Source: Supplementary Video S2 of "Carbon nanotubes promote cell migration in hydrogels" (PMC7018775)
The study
The authors make injectable glycol chitosan hydrogels with different amounts of carboxylated multiwalled carbon nanotubes (CNTs; 0, 250, 500 or 750 µg/ml) and test how the CNTs affect recruitment, migration and adhesion of immortalised human vocal fold fibroblasts.

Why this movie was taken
It is one of four recruitment movies, one per hydrogel; this one is labelled CNT250 (250 µg/ml CNT). A cell-free hydrogel droplet was set in a slide well, and fibroblasts stained with Vybrant DiI (orange, labels the cells) were added around and over it. Imaging began after 24 h of incubation. Laser scanning confocal, single view at the droplet's border; the unstained hydrogel is on the left side of the image. The printed clock runs from 0 to about 13.5 h; frames appear to be roughly 30 min apart (inferred). Scale bar 100 µm. The colour bar at lower right is a time legend.

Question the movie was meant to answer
Do the fibroblasts around this hydrogel change position relative to its edge over time, and if so in which direction and how far?

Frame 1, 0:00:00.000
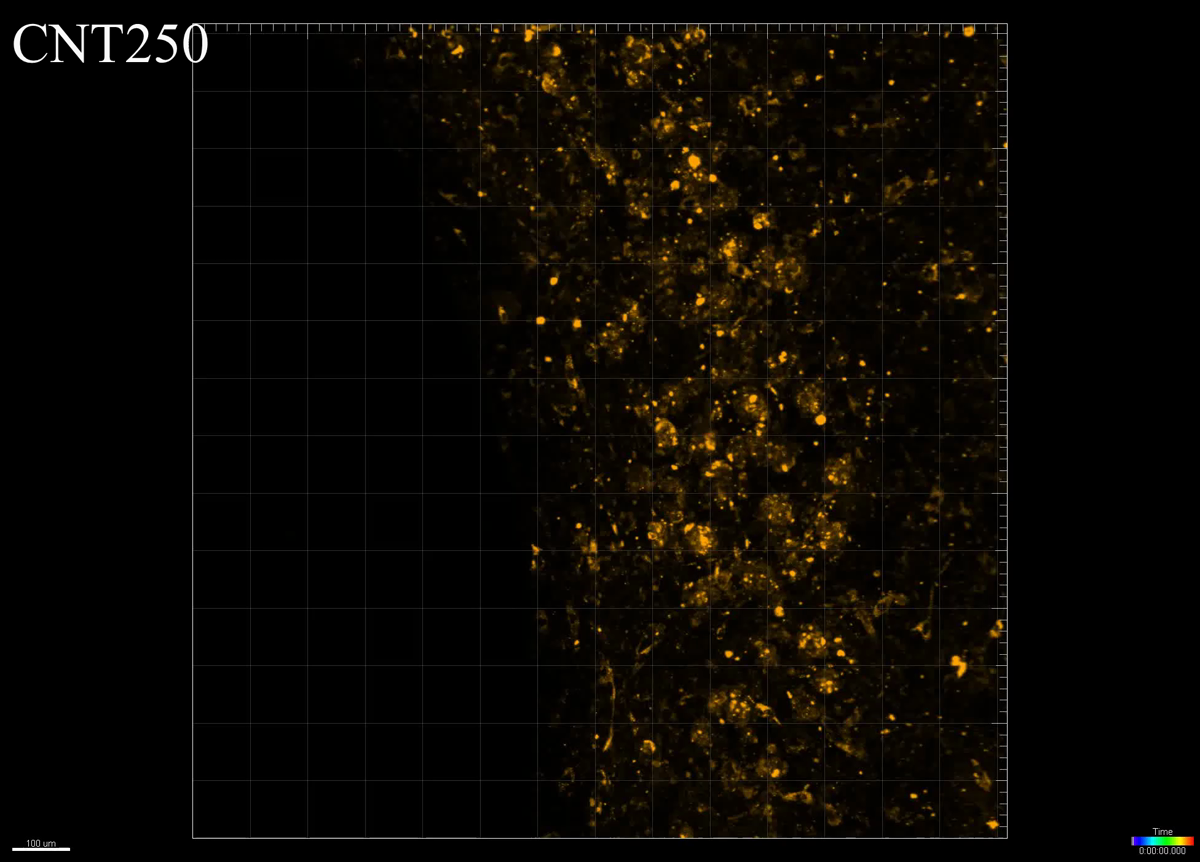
Vocal fold fibroblasts surround a cell-free glycol chitosan droplet loaded with carboxylated nanotubes, a model of injected material that host cells must find and colonise. In general, fibroblasts crawl by extending actin-rich protrusions, gripping a substrate through integrin adhesions and pulling the rear forward with actomyosin. Cationic chitosan and proteins adsorbed to nanotubes could offer that grip, while the gel's mesh could obstruct entry. The movie asks whether cells move toward or into the gel, and how far.

After 24 h of co-culture, the fibroblasts form a dense population ending at a ragged, slanting front, with almost no DiI signal in the several hundred micrometres beyond it. Because the gel is unstained, this front marks the limit of labelled cells and only approximates the gel's edge. Many cells or small clusters, roughly 40–60 µm across, are rounded and speckled, as expected once membrane-inserted DiI is internalised into vesicles. A few are slender and spread, including one over 100 µm long lying along the front, so some cells have adhered and polarised. Compact bright bodies are probably rounded cells, and the smallest specks vesicles or debris. Any recruitment during the first day is already past, and one frame cannot reveal direction.

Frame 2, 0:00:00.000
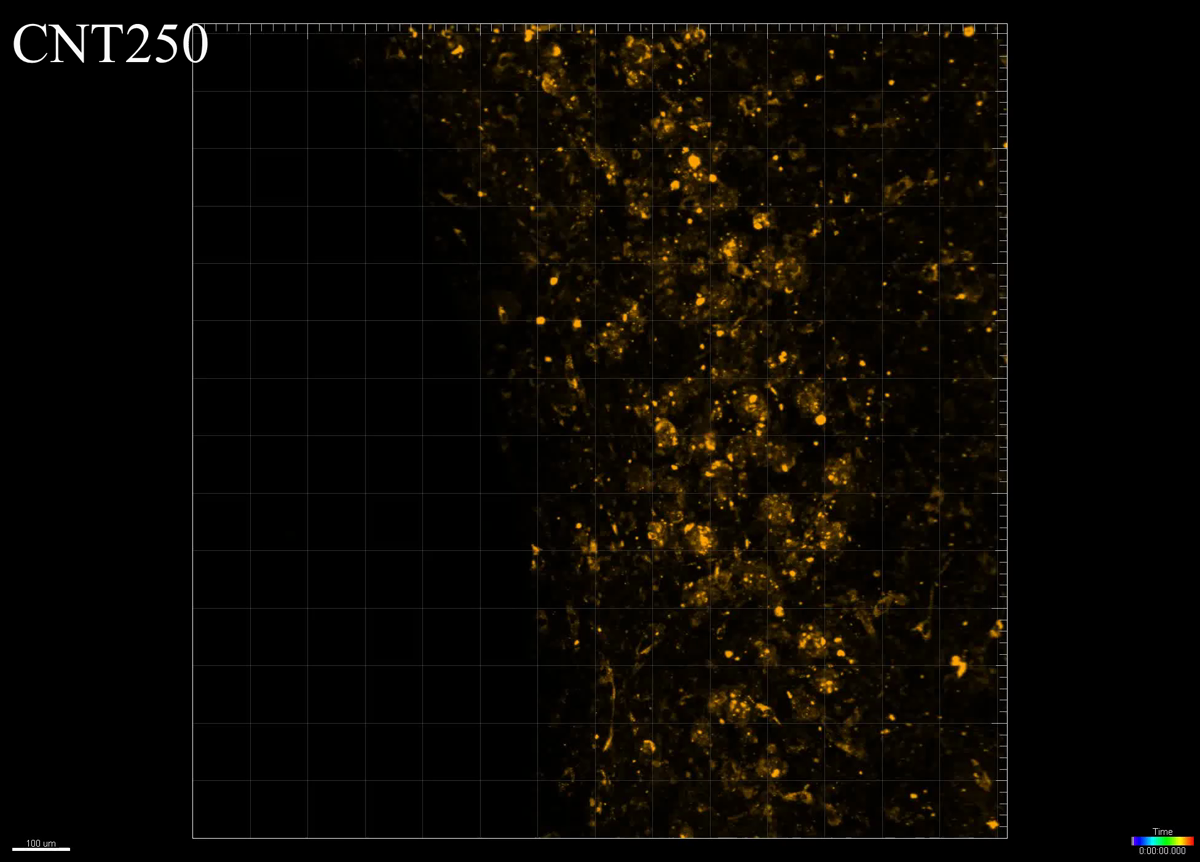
The fibroblast population has not changed, because no experimental time has passed: the clock still reads zero, and every rounded cell, slender cell and bright body at the front and behind it keeps its position and shape. This is the same moment shown again, so the stillness says nothing about whether the cells are motile, firmly adhered or blocked by the gel. It does give a baseline, since the ragged front and the distinctive cells near it, such as the long one lying along the margin and the few compact bright bodies at the border, can serve as landmarks. Once the clock advances, separate displacements of individual cells would point to crawling, whereas a shared shift of all of them would more likely mean that the gel or the stage had moved.

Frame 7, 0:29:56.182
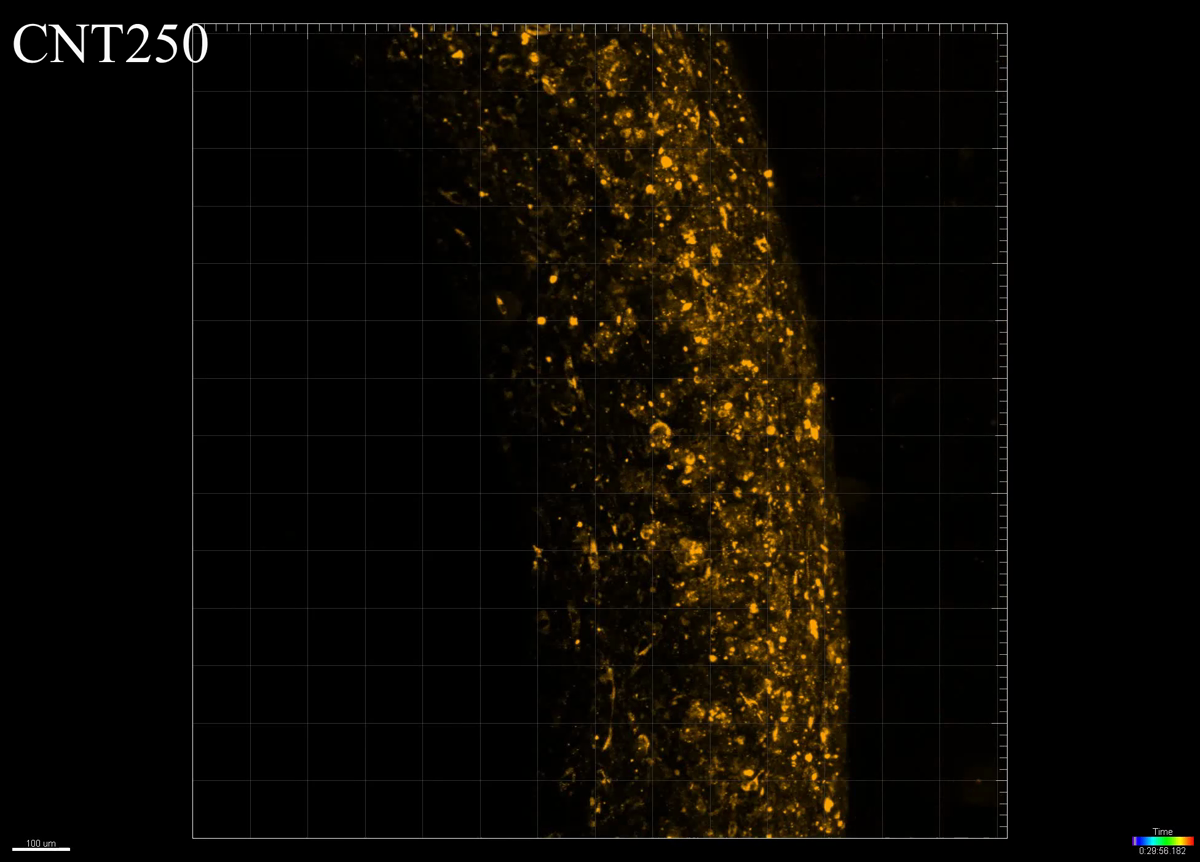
The fibroblast layer has pulled in toward the hydrogel as a connected sheet, probably because its far side lost adhesion to the well floor and tension stored in the cells and their matrix drew the freed margin in. Cells along the gel-side front, including the long one, have barely moved, whereas recognisable bodies deeper in the population shifted by roughly 50 to 90 µm. The far side, which still held cells half an hour ago, is now almost empty beyond a smooth, densely packed edge, so its outermost cells must have moved about 250 µm or more. That is far faster than fibroblasts usually crawl. Slender cells near the new edge lie parallel to it, consistent with tension along a free margin.

The wells with no, 500 and 750 µg/ml nanotubes, recorded on the same clock, collapse in this same half hour, so nanotubes did not cause it and a shared disturbance probably set it off. In other work, shaking or a medium change makes dense fibroblast sheets peel from their edges and contract, even with Rho-kinase or actin drugs (PMC13274700), so fresh actomyosin pulling need not be involved. The stationary front argues against stage drift, but gel deformation could contribute. The front has not visibly advanced into the gel.

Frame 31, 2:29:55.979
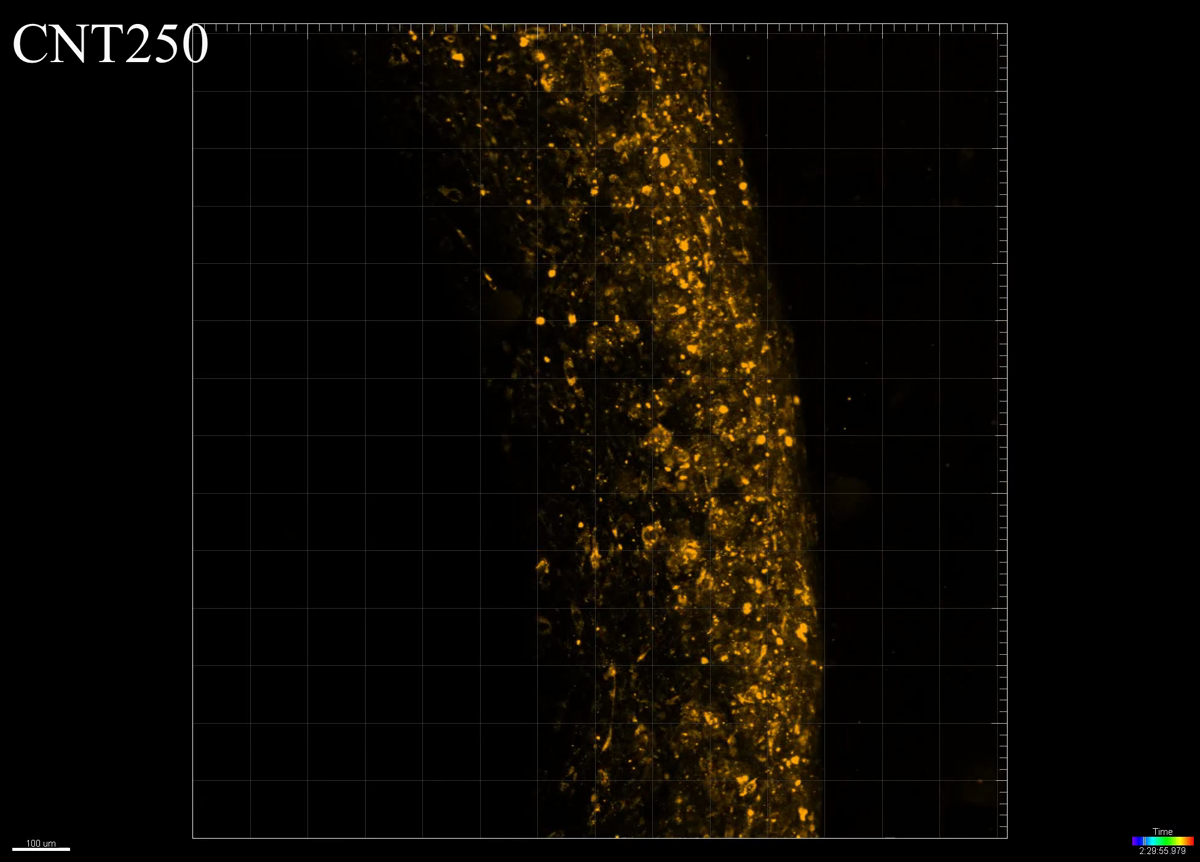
The fibroblast sheet is still shortening toward the gel, but much more slowly. Its far margin has moved in another 40–45 µm over two hours, about 20 µm per hour and slightly slower by the end, after more than 250 µm in the first half hour. A fast recoil followed by slow creep suggests that released tension gave way to sustained actomyosin contraction or viscous tissue relaxation, so my earlier recoil explanation covers only the first phase.

The compaction is graded. Bright bodies at the free margin moved about 45 µm and those just inside about 15–20 µm, while those in the gel-side half hardly moved, probably because adhesion there anchors the sheet. Gradual gel deformation under the cells remains possible.

One slender cell at the gel-side front advanced about 40 µm, obliquely along and slightly beyond the margin, while its neighbours stayed put, which fits individual crawling. Another front cell retreated about 20 µm, so the front as a whole has not advanced.

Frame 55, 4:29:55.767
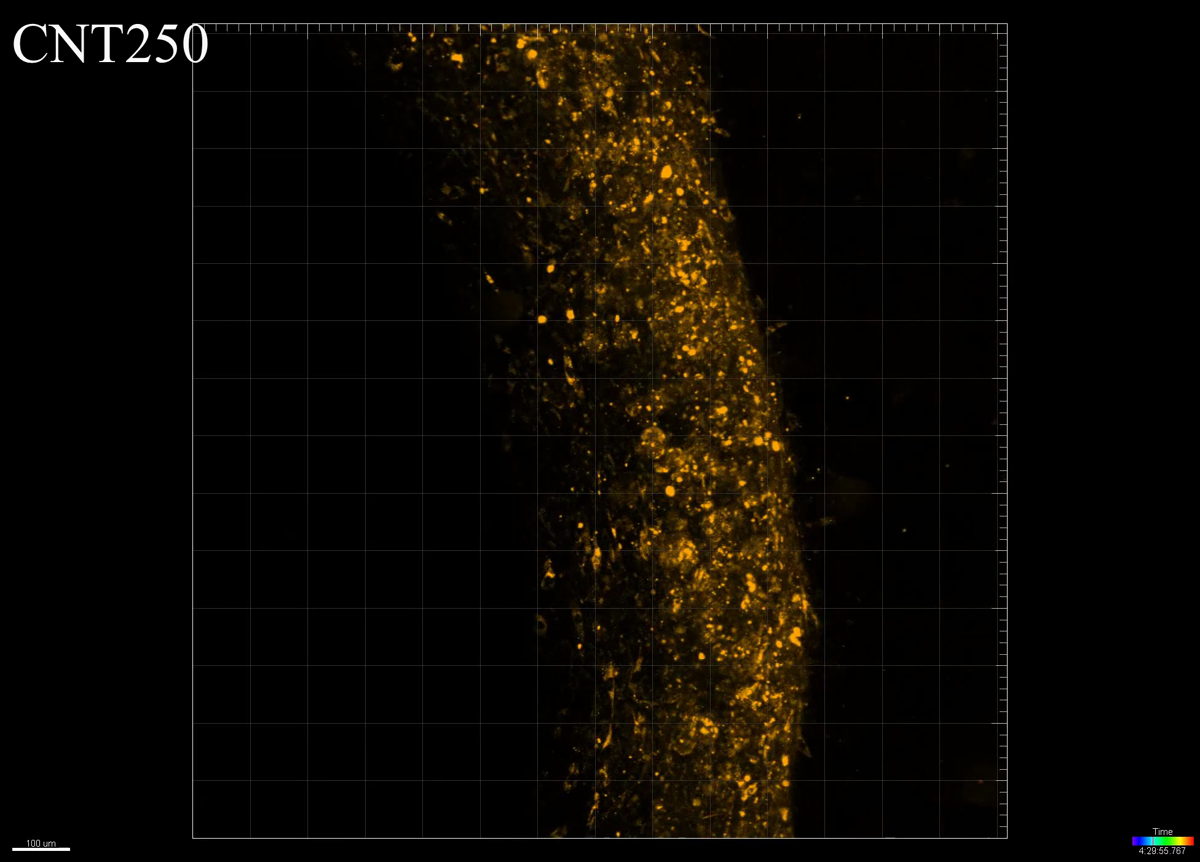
The fibroblast sheet has almost stopped shortening except along its free rim, which is still being drawn in. The margin moved about 40–45 µm in its upper part but only 20–30 µm in the lower half, as a thin, dim rim closed up against the denser cells behind. Bright bodies on the rim moved steadily, by about 30–35 µm, whereas most of those some 50 µm further in shifted less than 10 µm over the two hours. Adhesion there probably now balances the tension, leaving only the weakly held rim to compact.

The once-smooth margin now bears several slender cells projecting away from the gel. At least one stayed almost in place as the sheet withdrew past it, so it probably gripped the well floor; another pushed its tip about 15 µm outward, so some are spreading onto the floor. Not every cell is therefore recruited gelward.

At the gel-side front, a slender cell travelled about 40 µm gelward in 90 minutes while a neighbour stayed put, supporting individual crawling, but the front as a whole has not advanced.

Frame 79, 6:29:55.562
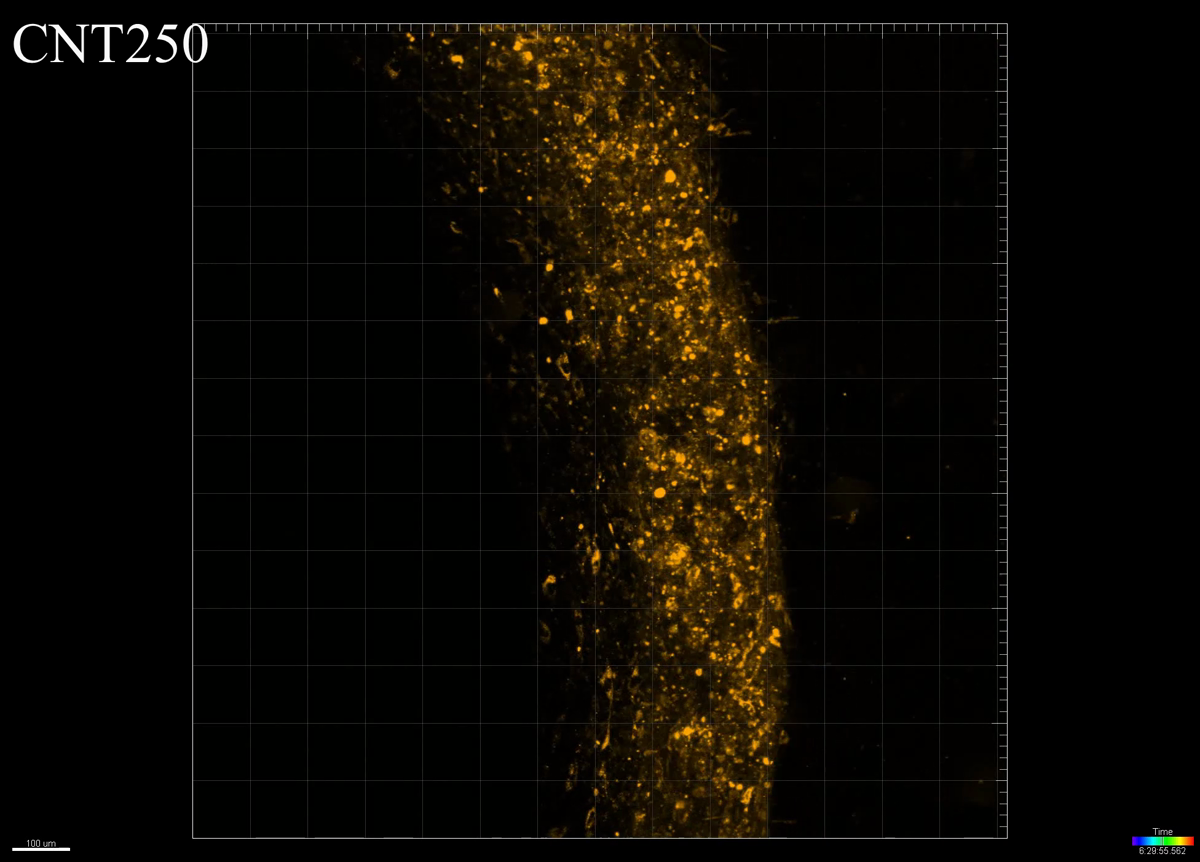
The fibroblast sheet starts shortening again after a near standstill, in a pulse confined to its lower half. Its free margin there moved about 35–45 µm. Cells just inside hardly shifted in the first half hour, sped up to about 20 µm per hour between 5.5 and 6 h, and slowed again by 6.5 h; one bright marginal body moved at roughly 25 µm per hour. Renewed movement does not fit smooth viscous relaxation. Stronger actomyosin contraction or local failure of adhesions under existing tension could each produce it, and gradual gel deformation remains possible. A landmark body in mid-sheet was drawn about 15–20 µm gelward, while cells near the front and at the sheet's upper end hardly moved, so anchorage still holds there.

Outward crawling is now clearer. A slender fibroblast whose tail still reached the margin at first pulled free and travelled about 45 µm away from the sheet, opposite to its retraction. Other slender cells project outward where the margin is nearly still, probably gripping the well floor.

At the gel side, two front cells shifted 25–30 µm back toward the population or along the front. The front has not advanced, so compaction, rather than invasion, dominates gelward movement.

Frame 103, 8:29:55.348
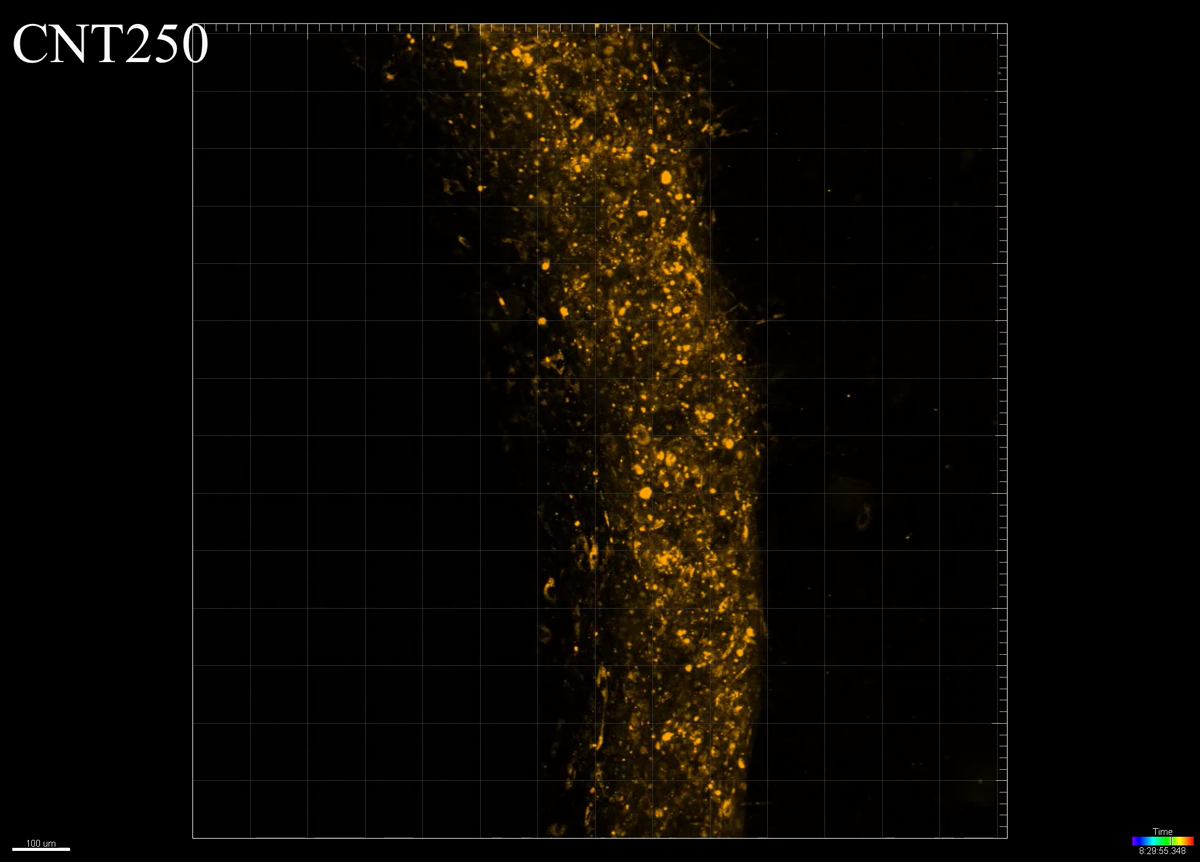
The fibroblast sheet has sped up its retraction toward the gel, and the pull now reaches deeper into it. A bright body on the lower margin moved about 45 µm, some three-quarters of it in the second hour, peaking near 30 µm per hour. A body further inside was nearly still for the first hour, then shifted about 20 µm, and the large mid-sheet landmark moved about 25 µm, up from 15. Acceleration further weakens passive relaxation; cells probably contracted harder or lost grip on the well floor, although gel deformation remains possible.

Cells near the gel-side front and at the sheet's upper end moved far less, so the anchorage persists and the dense band is closing on the sparse front cells. Two slender front cells drifted about 20–25 µm back toward the population, and the front has not advanced.

The isolated fibroblast beyond the margin crawled another 30 µm outward, against the sheet's motion, so individual migration and collective contraction still run in opposite directions.

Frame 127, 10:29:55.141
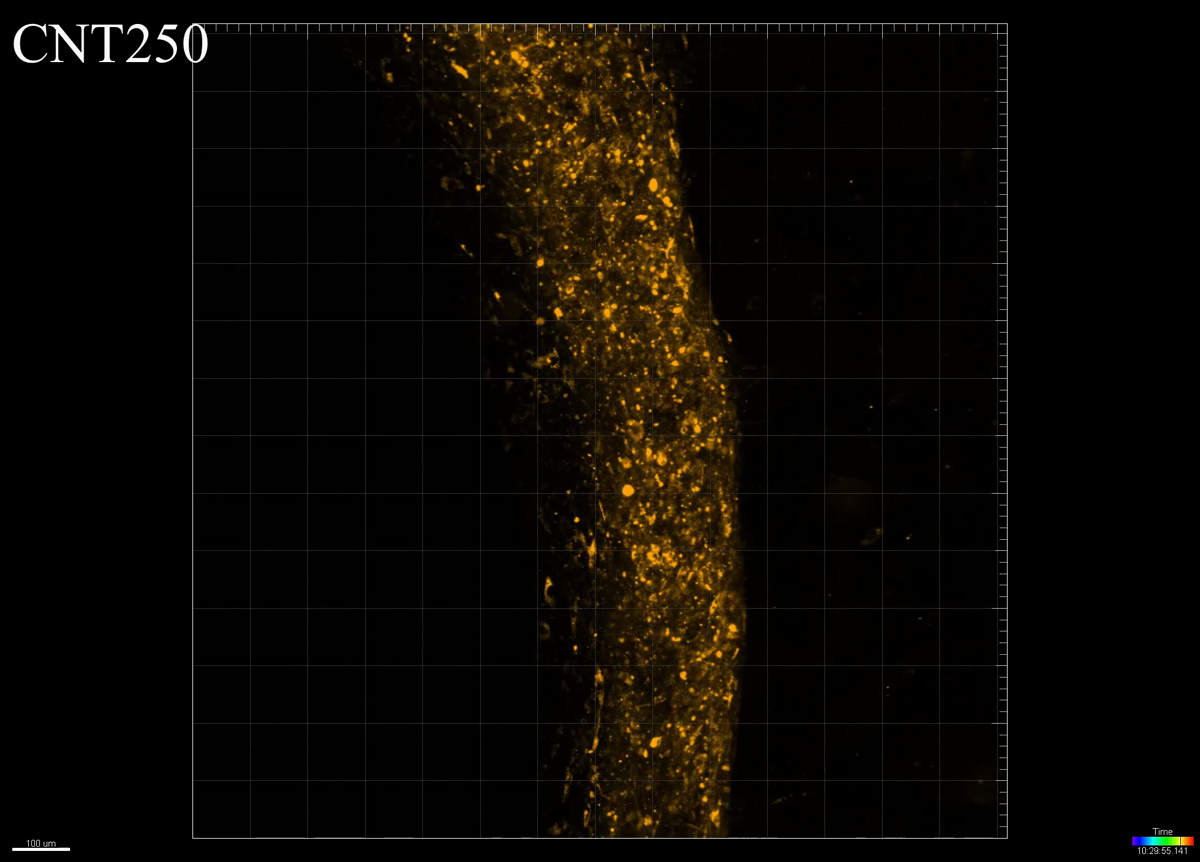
The fibroblast sheet is losing its grip on the well floor along the upper free margin, which earlier held. Slender cells projecting outward there persist for the first hour but are gone by 10 h; the margin they held has drawn in by about 60 µm, half of it in the half hour when they disappeared, and cells about 50 µm behind it moved about 25 µm gelward. That sequence fits anchoring adhesions failing under tension. Farther down, what appears to be one slender cell was drawn in about 80–90 µm, fastest just before 9.5 h, so that outward hold was temporary.

Lower down, the acceleration has passed. The mid-sheet landmark and a marginal body each moved about 30 µm, mostly in the first hour. With both shifting equally, this part moves almost as a block, and compaction has passed to the band between it and the front. Pulses separated in space suggest local slip under tension, though gel deformation remains possible.

Front cells shifted at most 10–20 µm, without advancing. The isolated fibroblast still crawls, about 35 µm, but now mostly parallel to the margin. It is no longer alone: beyond the upper-middle margin one faint fibroblast moved outward by more than 60 µm in about an hour, and another was left on the floor as the sheet withdrew.

